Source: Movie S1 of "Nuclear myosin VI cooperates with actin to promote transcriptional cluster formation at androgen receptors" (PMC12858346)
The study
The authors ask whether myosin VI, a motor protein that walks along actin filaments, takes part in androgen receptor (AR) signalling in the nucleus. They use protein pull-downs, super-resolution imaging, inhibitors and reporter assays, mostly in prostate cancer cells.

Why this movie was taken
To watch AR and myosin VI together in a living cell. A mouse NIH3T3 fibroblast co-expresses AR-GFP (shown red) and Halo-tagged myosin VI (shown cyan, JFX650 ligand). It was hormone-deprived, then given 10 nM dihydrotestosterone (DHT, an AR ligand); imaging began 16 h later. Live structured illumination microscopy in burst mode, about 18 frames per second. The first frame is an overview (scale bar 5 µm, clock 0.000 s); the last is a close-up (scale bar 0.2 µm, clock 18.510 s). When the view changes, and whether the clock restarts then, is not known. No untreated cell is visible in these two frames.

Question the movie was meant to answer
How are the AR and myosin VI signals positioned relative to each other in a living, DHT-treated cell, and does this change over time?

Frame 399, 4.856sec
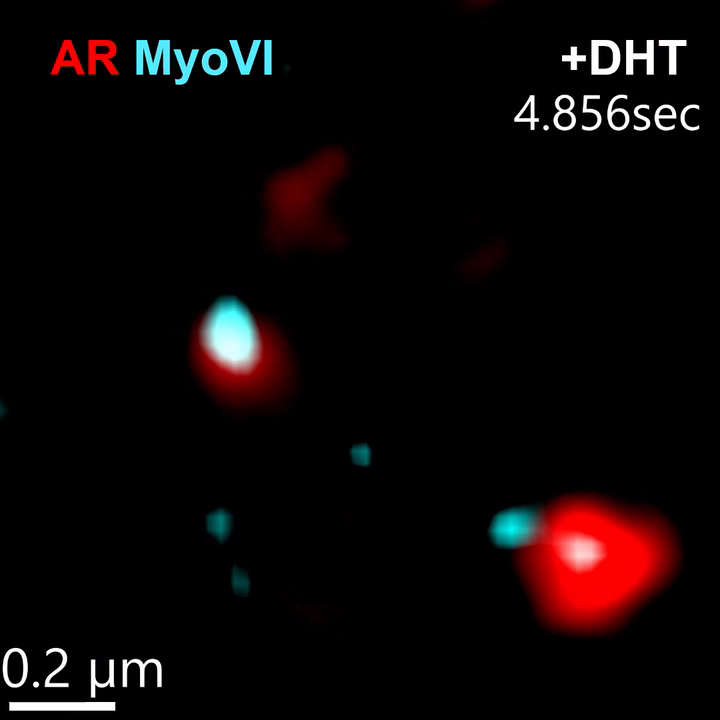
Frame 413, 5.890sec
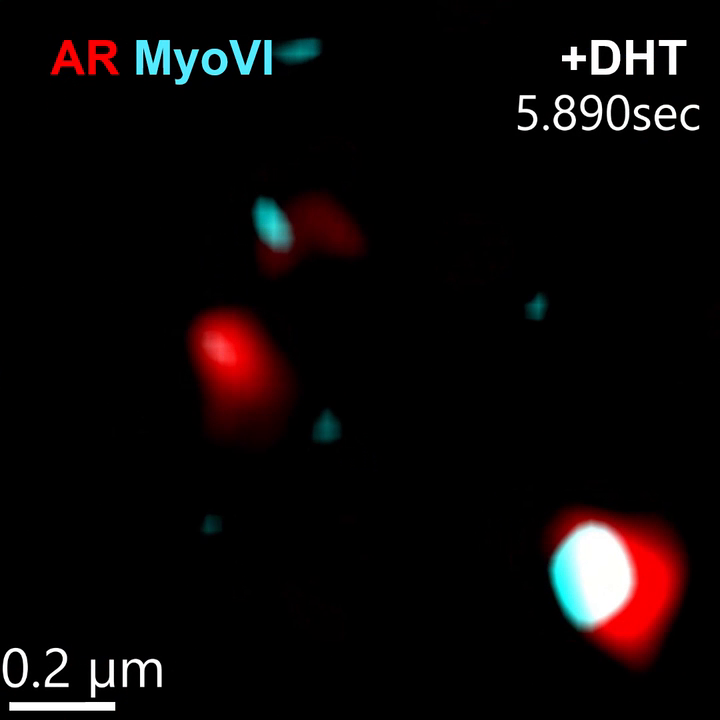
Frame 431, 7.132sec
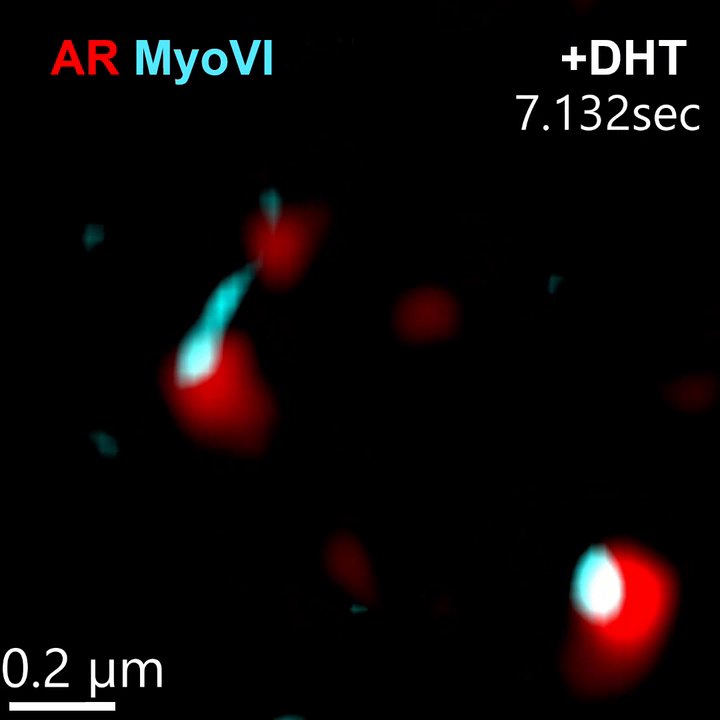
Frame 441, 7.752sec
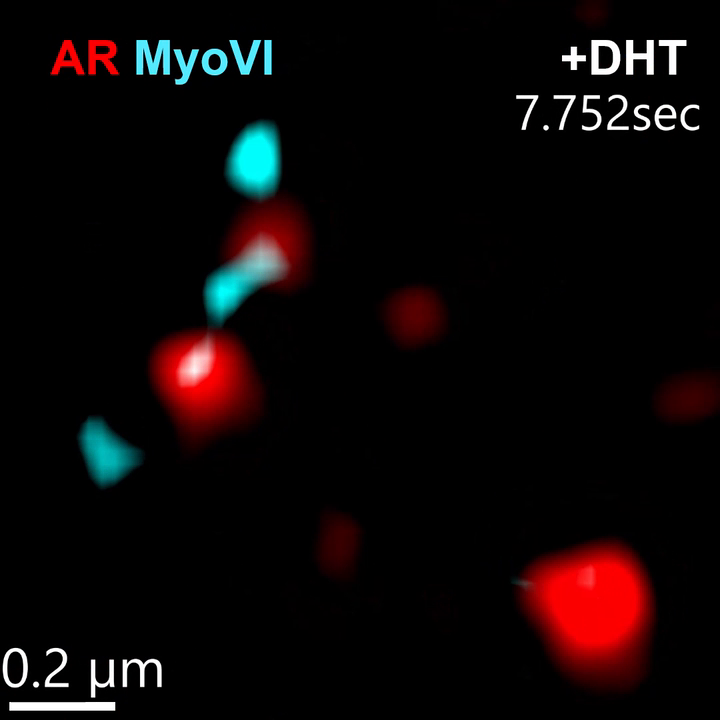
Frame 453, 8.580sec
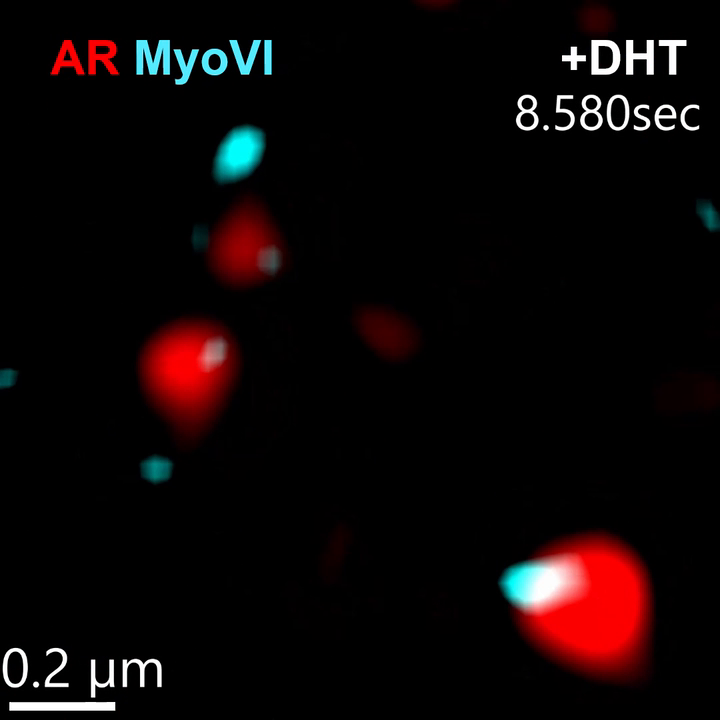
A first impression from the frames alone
Transient myosin VI strands re-form in the same gap between two AR foci and once connect them. Seen: a strand about 0.4 µm long reaches from the middle focus toward the upper one near 4.0-4.4 s and retracts toward the middle focus. Another forms in the same gap at about 6.9 s, overlaps both foci by 7.55 s, thins mid-way and is gone by 8.2 s. Known: myosin VI walks one way on actin, and the observed length changes are faster than its in vitro speed. Inference: motors may decorate a short nuclear actin or chromatin fibre by binding and release, rather than hauling AR. Reuse of the gap about 3 s later argues for a lasting, unlabelled scaffold.

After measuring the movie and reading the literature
Brief myosin VI strands between androgen receptor spots
In one hormone-treated mouse cell, myosin VI signal twice formed a thread about a third of a micrometre long in the space between the same two androgen receptor spots, joining them once of two times; the paper already shows both threads, and the idea of a lasting hidden fibre is untested.

Androgen receptor (AR) gathers in small nuclear spots after hormone, and myosin VI comes and goes at them. The first reader saw myosin VI threads form twice between the same two spots and suggested motors decorating a lasting, unlabelled fibre. That cause cannot be tested here: there are no raw exposures, no DNA label, and no movie with actin or the motor blocked.

The threads are real features of the movie, 2 of 2. Each picture is 0.207 s after the last. The first thread is 323-334 nm long at 4.03-4.44 s, then shrinks; it misses the upper spot. The second begins as a punctum in mid-gap at 6.93 s, reaches 339 nm, touches both spots, splits, and is gone at 8.17 s. So 1 of 2 connects the spots.

Is the gap special? Partly. Myosin VI covers it in 12 of 39 pictures, against 0-7 in eight equal sectors round the middle spot. Yet 4 of those 8 sectors also have repeat visits, though smaller, and the two paths differ. Return after 3 s therefore does not require a stable fibre.

How do threads form? The first joins two puncta. Over all close-ups, however, only 9 of 25 thread onsets had two or more pieces just before; 14 had one and 2 had none. Binding and release of nearby puncta is still my first choice, at about even odds. The jump from 151 to 334 nm in one step, about 0.9 µm/s, exceeds the 91 nm/s of single myosin VI in living cells, but a merger would look the same. Because the movie was made by sliding processing, blending of successive exposures is a likely contributor; that is inference.

Is actin the track? Movies S2 and S3, one further nucleus, carry an actin label. No displayed actin lay on 13 of 19 thread onsets, but 6 of 19 had some. The long S2 threads at about 8.0-8.4 and 11.2-11.6 s had 0-0.4%, while two pictures at a bright actin mass had over 60%. In the overview, threads lay nearer to actin than randomly moved copies. Actin is often close, seldom along; short filaments could be missed.

The source paper prints both threads in Fig. 3A, arrows the second, and says myosin VI appeared to bridge AR clusters. Fig. 3D also prints an S2 thread without comment. The nearest other paper opened describes myosin VI as an anchor of RNA polymerase II clusters. What remains is detail: lengths, onsets, and actin counts from two nuclei. The observation is confirmed with corrections; the lasting scaffold is unproven.

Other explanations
(1) Myosin VI along a short nuclear actin filament (about 20%). Against: at strand onset, pixels with actin above 50/255 were zero in 10 of 13 S2 and 3 of 6 S3 onsets (13 of 19, one nucleus); the large S2 bridging strands at 455-461 and 506-512 show 0-0.4% actin pixels though bright actin lies elsewhere in the field. For: 6 of 19 onsets did carry actin; of 9 S2 strand snapshots touching two AR objects, 5 had none, 2 had 0.06 and 2 (frames 488, 491, at the bright actin mass) had 0.61-0.63; 3 of 4 in S3 had 0.02-0.09. In the S2 overview, strands lay near actin (within 40 nm) more than moved copies, 0.117 versus 0.017, but like rotated ones, 0.106 (n=258). So actin is often near and seldom along; the probe may miss short filaments and the display is thresholded.
(2) A lasting non-actin scaffold such as chromatin (about 10%). For: higher myosin VI cover in the gap. Against: 2 events; repeat episodes also in 4 of 8 control sectors; differing paths; no DNA label.
(3) Myosin VI as part of fusing or stretching AR condensates (about 12%). For: AR links the same foci at 2.43 s in Fig. 3A, arrowed by the authors. Against: no AR along the event 2 gap.
(4) Reconstruction artefact without real myosin there (about 8%). Against: repeats in a second nucleus. Raw data unavailable.

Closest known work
Nearest: PMC12858346 (source; opened by keyword, figures viewed): the same event named as bridging; left over are strand lengths, timing, onset, recurrence and actin counts. Nearest other paper opened: PMC8924246 (by keyword): nuclear myosin VI anchors RNA Pol II clusters, needs actin, mean D about 0.4 µm2/s; same anchoring idea, no AR and no strands in the passages read. PMC13003488 (opened by keyword): single myosin VI in living cells at 90.7 ± 56.8 nm/s; speed comparison only. PMC11621023 (opened by keyword): motion artefacts in multi-shot SIM with moving-window reconstruction; general rival. Only listed, openings read: PMC5707354 (myosin VI, NDP52, nuclear receptors), PMC10290672 (replication forks), PMC11549082 (nuclear actin and Pol II clusters).

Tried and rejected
Overview census: S1 rejected because the mask took in cytoplasm (530 µm2) and cyan pixels carry red, so its 0.725 'bridging' is not used; S2 bridging 0.391 versus 0.286 rotated and 0.018 moved (n=258 snapshots) may share the colour problem. A corrected version gave no output. Close-up null: ends on two different AR objects in 0.27 of S1 strand snapshots (n=11) versus 0.20 rotated, 0.10 moved; S2 0.45 (n=20) versus 0.13, 0.05; S3 0.40 (n=10) versus 0.17, 0.04. Snapshots are not independent and the authors chose crops with AR contacts: suggestive in S2/S3, no clear excess in S1. Claim that strands generally assemble from puncta: narrowed, 9 of 25 onsets. Claim that gap re-use is special: narrowed, 4 of 8 control sectors also repeat; sectors at 300 and 330 degrees partly hold the same strands and were not used as controls. Some S2 onsets near (60,585) and (131,137) lie at mask edges, so counts are approximate. Even/odd alternation of frame differences flips phase and is near equal overall; not interpreted.

